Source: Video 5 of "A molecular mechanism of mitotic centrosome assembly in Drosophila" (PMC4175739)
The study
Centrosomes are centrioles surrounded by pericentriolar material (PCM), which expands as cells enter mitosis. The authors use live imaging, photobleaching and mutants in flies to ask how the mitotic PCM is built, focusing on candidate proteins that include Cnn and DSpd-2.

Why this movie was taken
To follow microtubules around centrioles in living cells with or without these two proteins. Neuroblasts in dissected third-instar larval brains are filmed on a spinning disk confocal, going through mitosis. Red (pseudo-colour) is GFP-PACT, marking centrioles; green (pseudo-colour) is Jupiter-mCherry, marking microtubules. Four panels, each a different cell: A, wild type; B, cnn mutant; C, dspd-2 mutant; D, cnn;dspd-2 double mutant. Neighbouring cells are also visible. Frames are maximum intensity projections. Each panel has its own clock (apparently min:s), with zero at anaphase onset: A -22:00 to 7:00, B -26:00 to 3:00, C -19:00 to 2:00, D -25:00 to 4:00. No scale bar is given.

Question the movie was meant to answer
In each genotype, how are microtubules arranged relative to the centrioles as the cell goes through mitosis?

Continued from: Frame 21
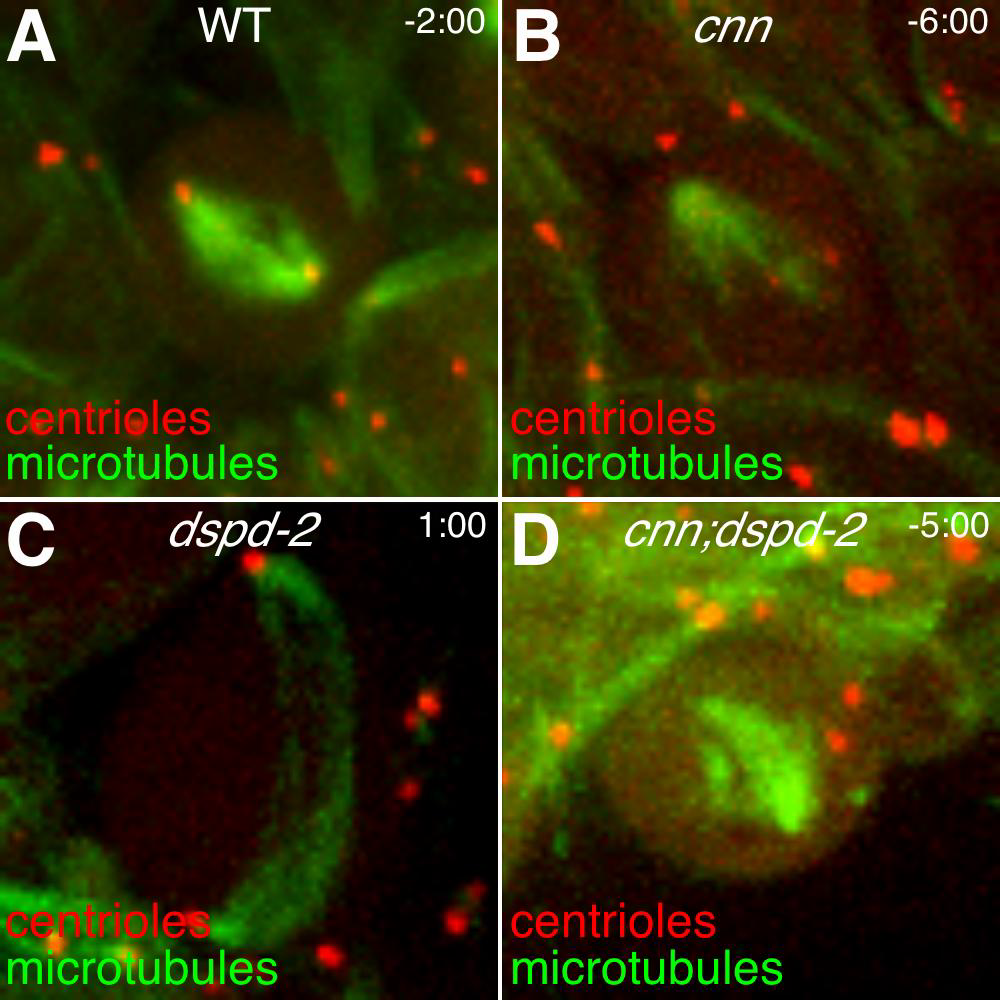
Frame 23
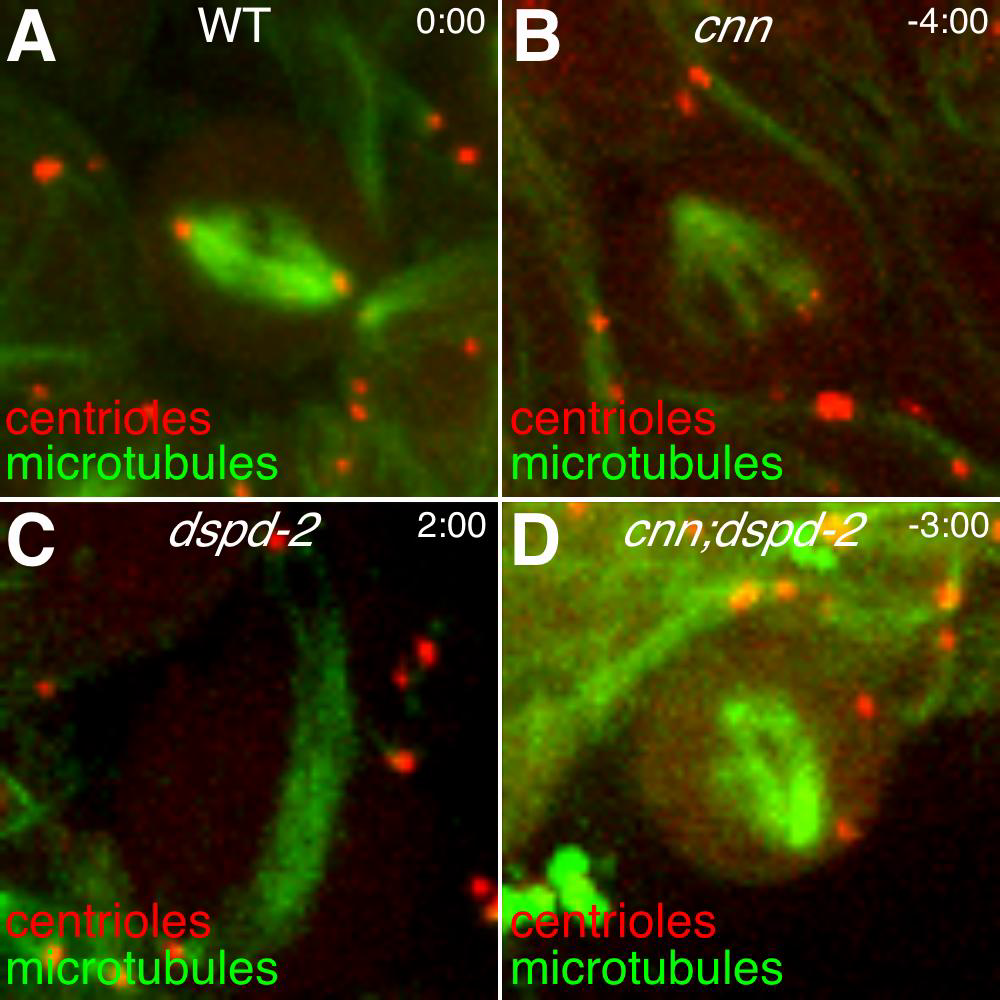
The wild-type cell reaches anaphase onset, and its spindle begins to elongate with a centriole still seated at each pole. It first shortens, then its poles move about 25% apart in the last minute, probably as sister chromatids (unlabelled here) separate, though the axis also tilts and depth could contribute.

The dspd-2 spindle eases its buckle within a minute without losing it. As the poles move a further 10 to 15% apart, the crescent opens out but stays clearly bowed, and Jupiter thickens in the middle while thinning at the poles, so microtubules are probably being bundled into a central spindle. One end is partly hidden, so the pole distance is approximate. Its clock then stops at 2:00.

The cnn spindle's gathering was temporary: its arms splay again from the centriole-free apex, while both centrioles draw together at the end of one arm, leaving a probably bipolar array with centrioles at one side only.

In the double mutant, the bundles arch into a loop around a gap that probably holds chromosomes. One centriole jumps near the bright pole but stays outside it, so proximity does not mean attachment.

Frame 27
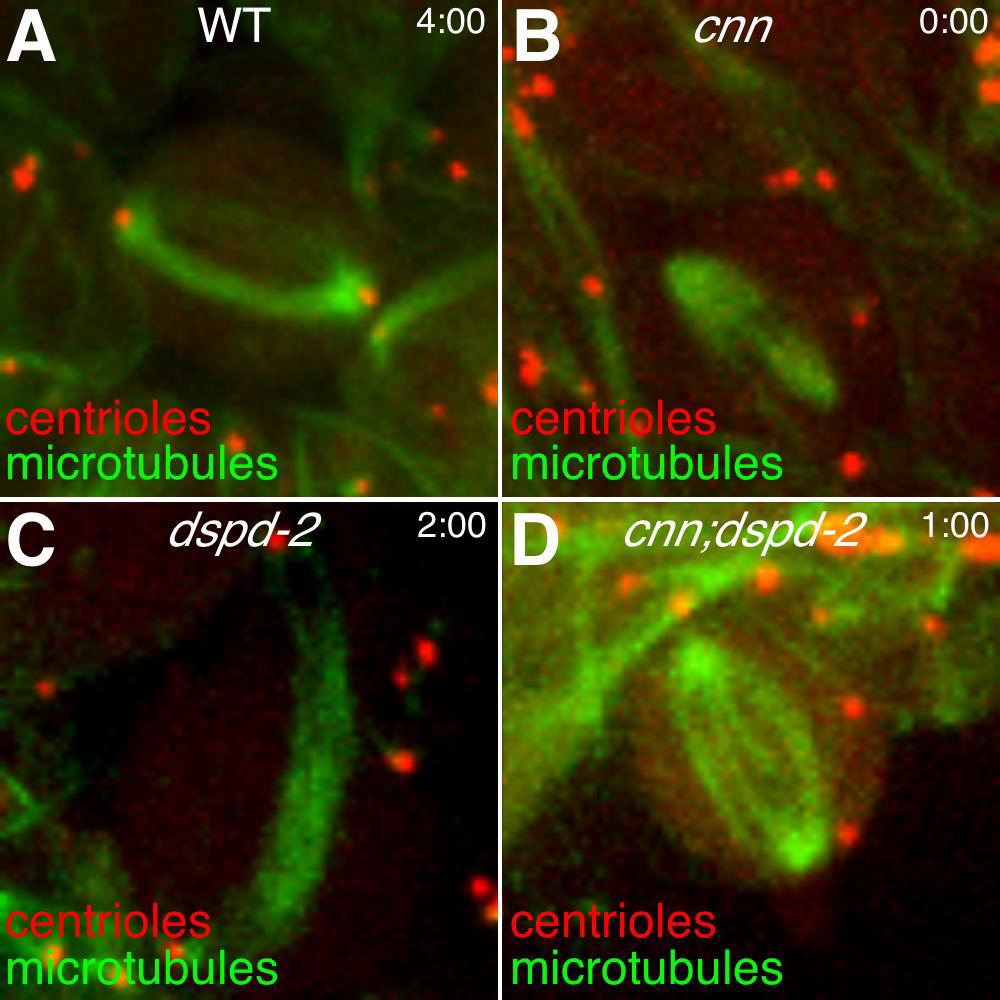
Three cells go through the switch from chromosome alignment to separation, and both spindles lacking Cnn do it with centrioles outside their poles. The double mutant's loop stretches into a barrel, mostly before anaphase. A minute after onset, Jupiter gathers at two compact poles joined by thinner strands, probably because chromosome-attached fibres are shortening while pole-focusing motors gather their ends. One centriole briefly touches a pole, then slips beside it; the other stays far to the side.

The cnn arms gather again, and at anaphase onset the spindle narrows and lengthens. Its second pole forms away from the centrioles, whose signal now lies clear of the flank, so this pole too is focused without them.

The wild-type poles move about 55% farther apart, fastest in the first minute, as the broad spindle becomes a bent bundle, probably antiparallel microtubules sliding apart. Both centrioles stay at the poles, one with the stronger aster, perhaps on the future neuroblast side. No furrow is evident. The dspd-2 panel is held at 2:00.

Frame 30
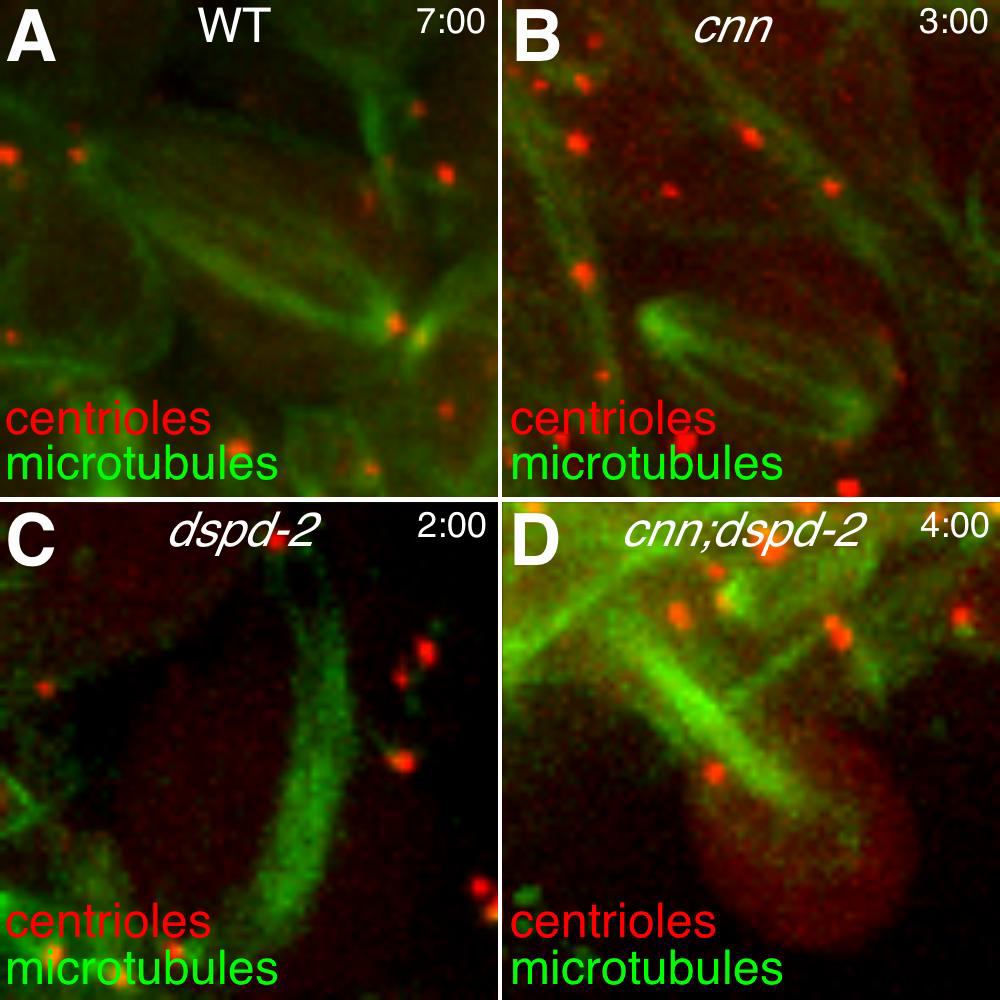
The spindles move through anaphase by shifting from gathering fibres at the poles to bundling microtubules between the separating halves, with or without centrioles at their ends. The double mutant shows this most clearly. Its bright poles fade, and within the last minute its barrel collapses into one dense rod, probably antiparallel microtubules crosslinked into a central spindle. Over the same two minutes the exposed flank draws in by about a third, leaving a narrowed neck and a rounded lobe that the rod enters, so a furrow is probably closing around the central spindle; the other side blends into neighbouring cells, so completed division cannot be seen. One centriole passes across the barrel and ends beside the rod, so it still marks no pole.

The cnn spindle lengthens by 15 to 20%, gathers Jupiter at two compact poles, then opens into separate strands. Its first pole stays brighter, and a faint centriole signal lies beyond the weaker pole, near the cell edge.

Wild-type poles separate another 40%, slowing each minute, as asters fade and the bundle spreads into strands. Both centrioles remain seated at the poles. Across these two mutant cells, which both lack Cnn, elongation continues without centrioles at the poles, so what the loss of Cnn most clearly costs is the link between centriole and spindle end.

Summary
In wild type, mitotic PCM lets each centrosome keep a dense aster, and these asters become spindle poles. Dense asters surround both centrioles at -22:00, microtubules reach inward by -13:00, a compact spindle forms by -9:00, and it elongates from 0:00 to 7:00 with a centriole at each pole. In the cnn cell, microtubules gather in lopsided patches at -26:00 that fade by -19:00, leaving one small focus on a centriole. Splayed arms later collect into a spindle whose bright pole lacks a centriole (-6:00), splay again (-4:00), regather by 0:00 and elongate to 3:00. The dspd-2 centrioles keep only small foci through -12:00, then sit near the ends of a long crescent (-6:00) that straightens by -1:00, bows in early anaphase and partly opens out by 2:00. The double mutant has no detectable asters. Its bundles appear away from asters by -13:00, probably from chromatin, then merge, stretch into a barrel by 0:00 and form a dense rod by 4:00. A bipolar array can therefore assemble without centrosomal asters.

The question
Microtubules stay centred on centrioles in wild type (-22:00, 0:00, 7:00). In the cnn cell they gather beside or around centrioles and later focus poles away from them (-26:00, -4:00, 3:00). In the dspd-2 cell they form small, centred foci, and the centrioles remain near the spindle ends (-12:00, -6:00). In the double mutant, centrioles hold no aster and mostly drift outside the poles (-18:00, -3:00, 4:00). Coupling therefore fails mainly without Cnn, while either protein alone supports some microtubule gathering. This fits other work in which γ-tubulin still reaches mitotic centrosomes in either single mutant but not in the double mutant (PMC10497398). The movie answers clearly for these cells but only partly for the genotypes, with one cell each, projected depth and no PCM marker.

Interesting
The dspd-2 spindle bends twice, at -6:00 and near 1:00, with its middle displaced by about 40% and then nearly 30% of the distance between its poles. Weak asters may fail to balance forces, so sliding microtubules push against poles near the cortex. I am moderately sure of the bending and unsure of the cause. Laser cutting the spindle, or reducing kinesin-5 or dynein, would test it.

Losing asters does not visibly lengthen the time from first internal fibres to anaphase: about 13 min in wild type and in the double mutant, and about 10 min in the dspd-2 cell. The double mutant's nuclear area fills with haze five minutes earlier, so a delay is possible if that was envelope breakdown. Neuroblasts mutant for sas-4 do delay mitosis through the spindle checkpoint, and wild-type neuroblasts are reported to finish about 6 to 7 min after breakdown (PMC4660220), so the wild-type cell here may itself be slow. Confidence is low with one cell each. Envelope and kinetochore markers, with and without Mad2, would test it.

In the cnn cell, both centrioles collect at one side by -4:00, and one pole stays brighter. One daughter might inherit both centrioles, and the brighter pole might reflect cell polarity. Confidence is low, because no division is seen. Imaging through cytokinesis in three dimensions with a polarity marker such as aPKC would test it.

